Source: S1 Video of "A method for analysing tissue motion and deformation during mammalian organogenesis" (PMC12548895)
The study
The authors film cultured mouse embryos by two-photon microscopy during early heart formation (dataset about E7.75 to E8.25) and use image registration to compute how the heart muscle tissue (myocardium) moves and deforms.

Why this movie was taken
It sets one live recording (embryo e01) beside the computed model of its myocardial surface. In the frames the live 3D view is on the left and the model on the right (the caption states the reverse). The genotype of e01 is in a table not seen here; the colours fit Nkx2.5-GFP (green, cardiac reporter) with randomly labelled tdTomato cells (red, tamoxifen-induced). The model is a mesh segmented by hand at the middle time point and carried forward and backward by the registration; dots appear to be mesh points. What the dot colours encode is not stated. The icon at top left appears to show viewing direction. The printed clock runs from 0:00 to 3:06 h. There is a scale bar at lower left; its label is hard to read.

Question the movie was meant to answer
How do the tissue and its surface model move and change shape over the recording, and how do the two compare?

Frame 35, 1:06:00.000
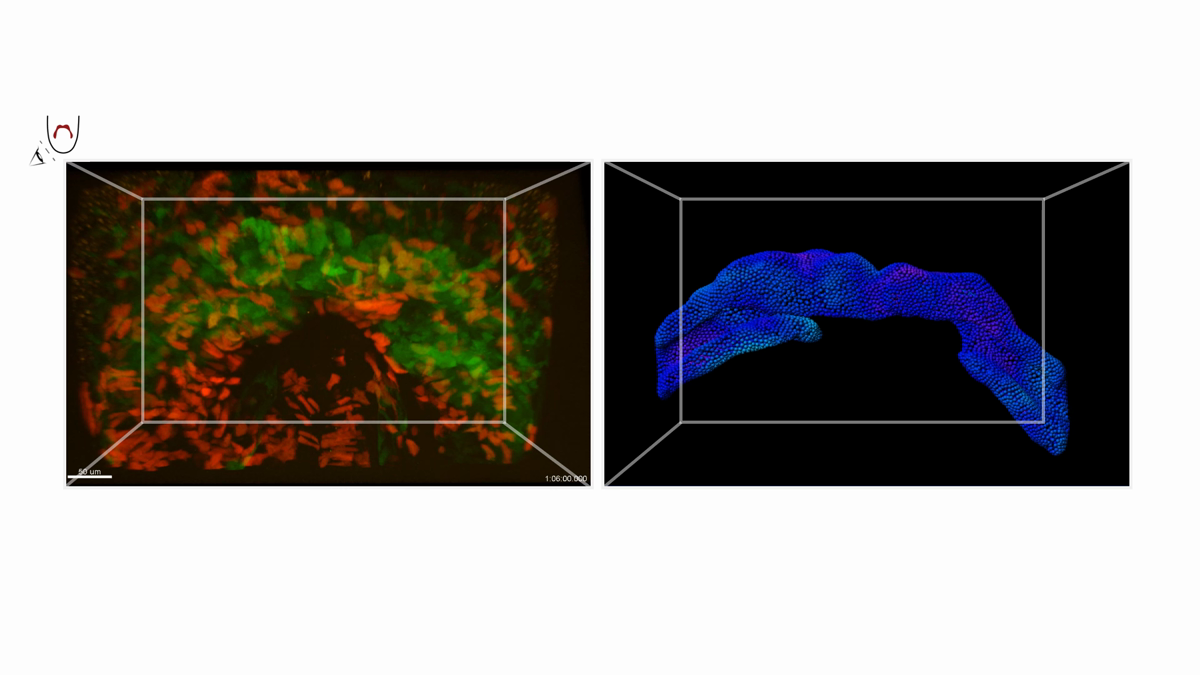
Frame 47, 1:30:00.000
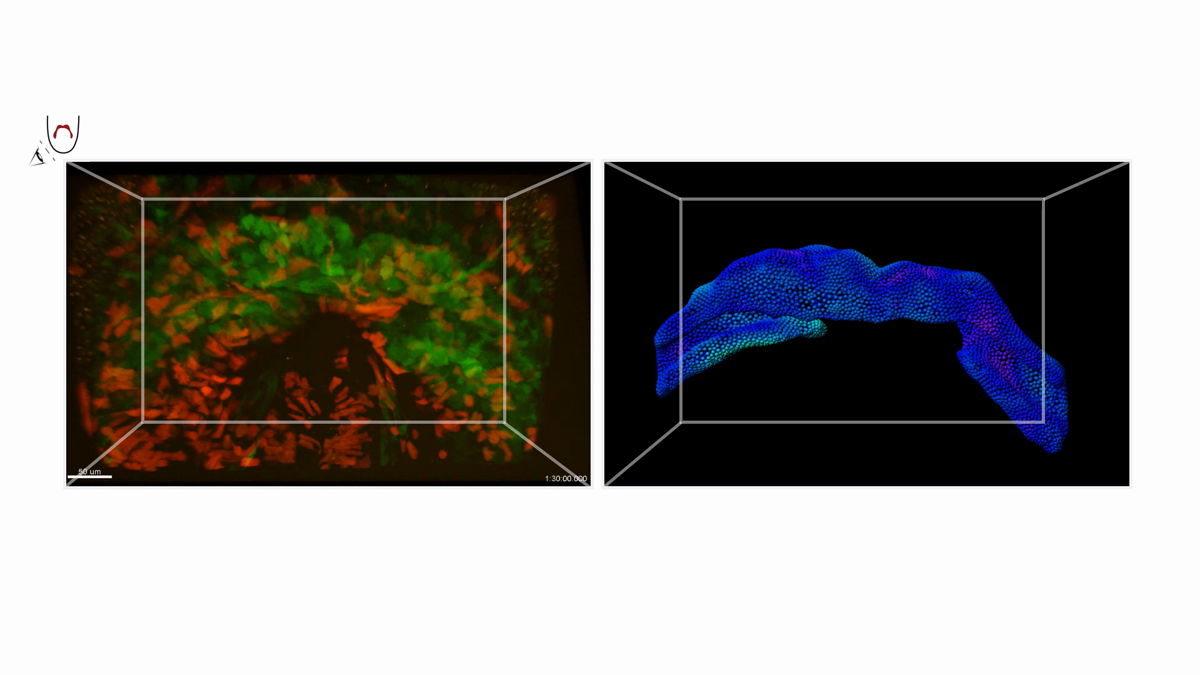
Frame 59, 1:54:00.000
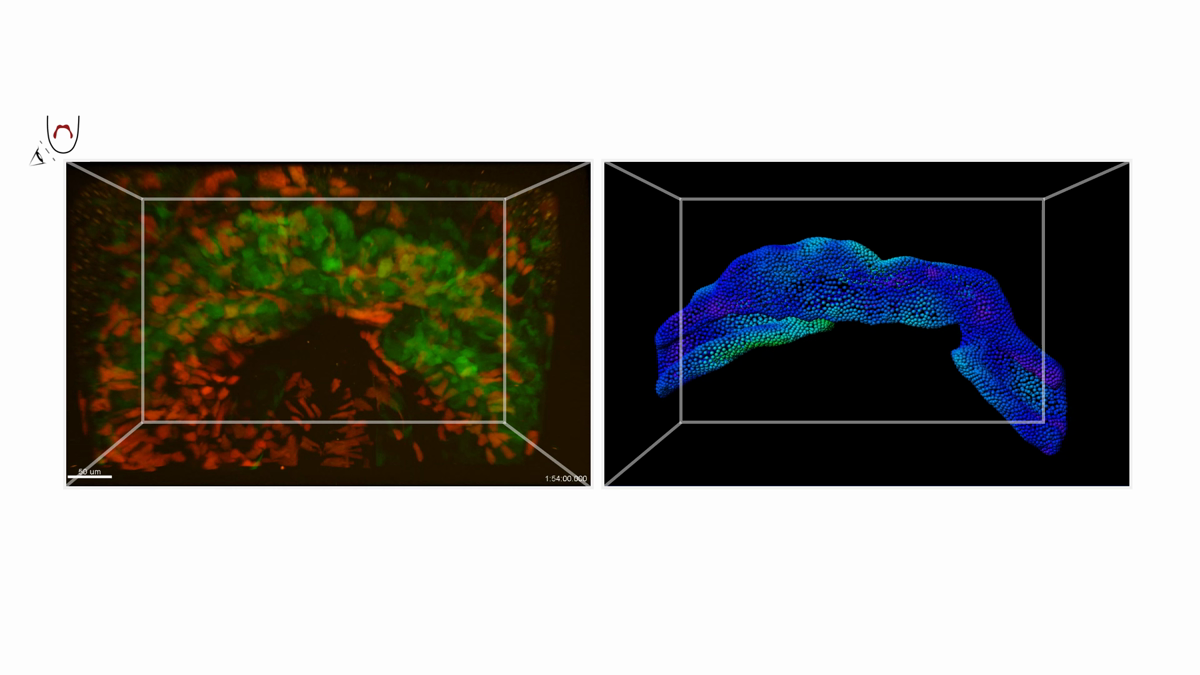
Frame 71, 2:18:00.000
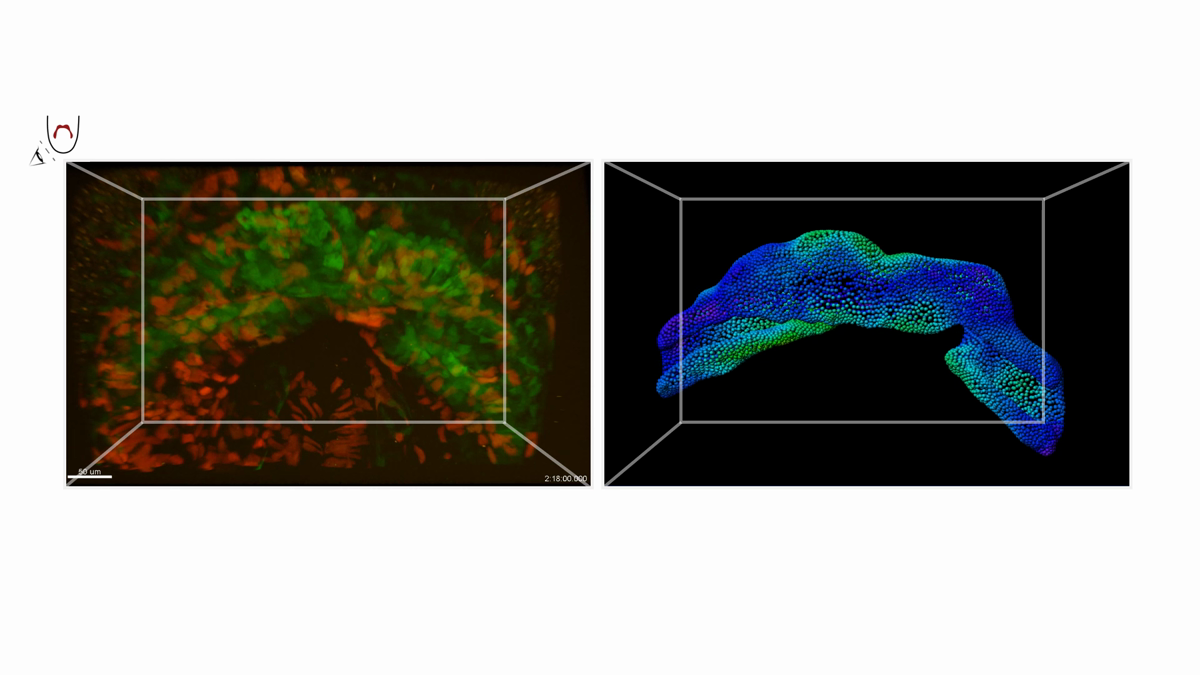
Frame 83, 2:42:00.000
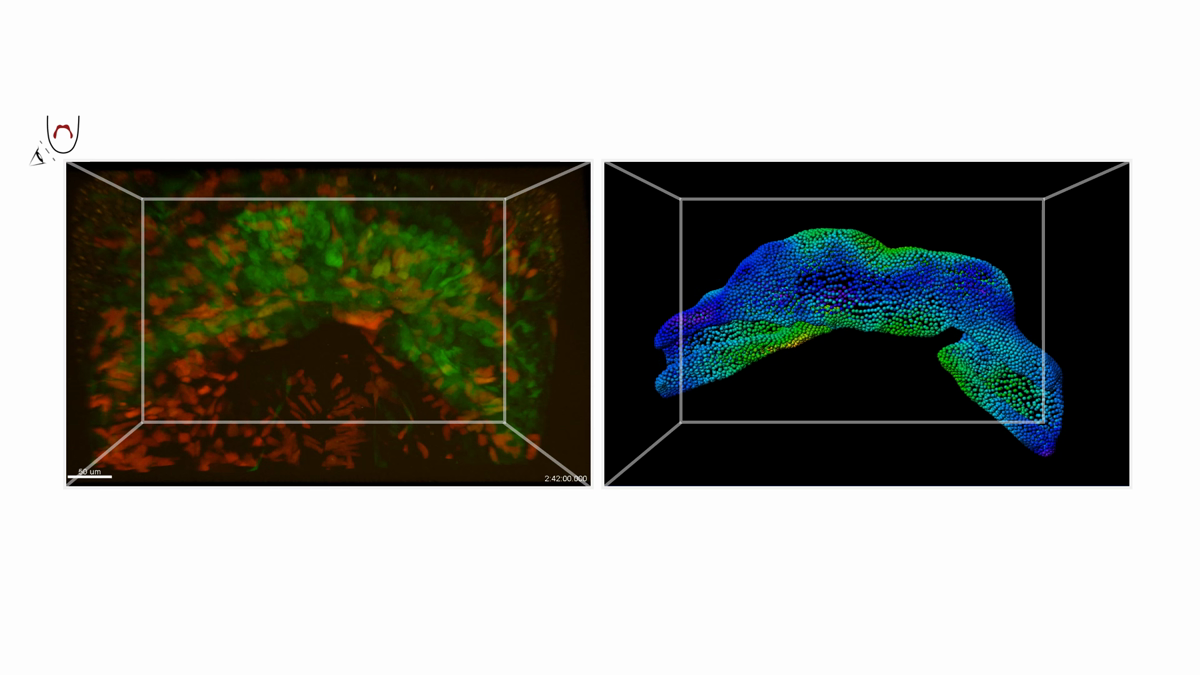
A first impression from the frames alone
The arch bulges as two domes in sequence, with a persistent groove between them. Seen: the dome above the folded limb rises first, mainly between about 1:06 and 2:18. The opposite shoulder becomes full and rounded mostly after about 2:18. A dent in the model outline and a cleft in the Nkx2.5-GFP surface persist between them, lying roughly over the midline ladder of tdTomato cells. Established: the crescent forms from bilateral progenitors, and the tube forms by bulging and folding around the foregut. Inference: the groove may be a mechanical seam between left and right heart fields, each bulging on its own schedule, and not one evenly inflating sheet. Tilt of the embryo could also expose one dome before the other.

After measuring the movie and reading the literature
Forming mouse heart bulges as two known lobes
In this one embryo the computed outline of the forming heart swells as two lobes with a dip between them, one lobe about 20 minutes ahead; the lobes and dip are already described, and tracked live cells did not confirm the lead.

The forming heart in this recording is an arch that swells into two lobes with a dip between them. That part is right. The dip is in the model outline at the first and last time points, and a cleft is visible in live GFP. It recurs in e27 and in the averaged atlas, where the lobes later merge.

The 'in sequence' part is weaker. Live cells do not confirm it: only 2 of 7 patches tracked on the left dome and 2 of 14 on the right rose from 1:06 to 2:18. Face-on cells need not follow the skyline, so this is missing support and not a refutation. In the model outline the image-left lobe reaches half its rise about 21 min before the right, and the order holds for all 432 overlapping window pairs. The lobes rise together; the gap peaks near 8 px, roughly 9 um, and nearly closes by the end. The authors' mean registration error is smaller than this, so error of that size alone is not a sufficient reason; I withdraw that argument. In-plane roll does not fit the limbs. Turning about the head-tail axis cannot be excluded in one projected view. One other embryo, e27, leans weakly the same way. The quiet first hour is the settling period the authors leave out of staging, and their own height curve starts its rise at the same time.

The proposed seam is not supported. The groove is lifted as far as the domes, becomes shallower, and moves past 2 of 2 cells followed. It lies only loosely over the red ladder. No force or clone was measured here, so cause is untested.

A midline difference is already in print. The nearest paper, the companion study, reports two hemi-bulges with a midline indentation, bilateral growth foci and a low-growth, stretched midline. The atlas paper reports bilateral bulges merging, variable between embryos. The source paper draws these shapes, and its averaged growth curves for the two ventricular halves cross near Gr3, without discussing dome order.

My reading is normal bilateral bulging with a modest lead on one side in this embryo's outline, from variation or view (about 78%). A true side-specific schedule is possible (8-10%) and needs several embryos measured in 3D in a midline frame.

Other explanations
1. Reproducible side-specific schedule, embryo right first: about 10%. For: lag in e01, weak e27, and the source's growth curves for the two ventricular halves cross near Gr3. Against: 1 continuous recording, live patches give no support, and the published growth bias is to the left, though that is rate and not height.
2. Tilt. In-plane roll: under 5% as sole cause; the limb difference is about -3 px while the dome difference is +7 px. Turning about the head-tail axis: not excluded, a possible contributor to the best explanation.
3. Model artefact (one mesh drawn at the middle time point, smoothed, carried by registration): about 10% for the lag, as live tracks do not confirm it, though mean error is smaller than the gap. The dip is not an artefact: the cleft is in live GFP.
4. Groove as a fixed mechanical seam between left and right fields: about 3%. Against: it rises as far as the domes, shallows, and shifts past 2 of 2 cells. No force or clone data here. A skyline dip is not a material line, so a midline tissue difference remains possible and is already published.

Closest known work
Nearest: PMC13391082 (opened, passages), the companion study. Same: two hemi-bulges with a midline indentation, bilateral growth foci, low-growth stretched midline, left-biased growth at stage 4 and later. Differs: averaged maps, no per-dome outline timing.
PMC11357989 (opened, passages). Same: bilateral bulges merging into one, variable at the bulges and then at the midline. Differs: fixed embryos; systematic asymmetry reported in the inflow tracts from group 6.
PMC5731822 (opened, passages): live imaging, no left-right difference in cTnnT or Nkx2.5GFP onset; no dome timing.
Search hits only, not opened: PMC5705212, PMC9492702.
Left as new: only an unconfirmed outline lag of about 20 min in one embryo.

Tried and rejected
Optical flow: domes moved down on both sides and the rise did not appear; discarded. Two-way live patch tracking: 2 of 7 left and 2 of 14 right patches rose; reported as non-support. My earlier use of two hand-chosen cells as support for the lead is withdrawn: over the whole movie one moved up only 3-7 px and the other down 3-5 px. Live GFP edge of the left dome: clipped. Automatic scale bar: caught the page background. First e27 outline: clipped, redone. Clone literature search: no test of clones crossing this groove in titles and openings.

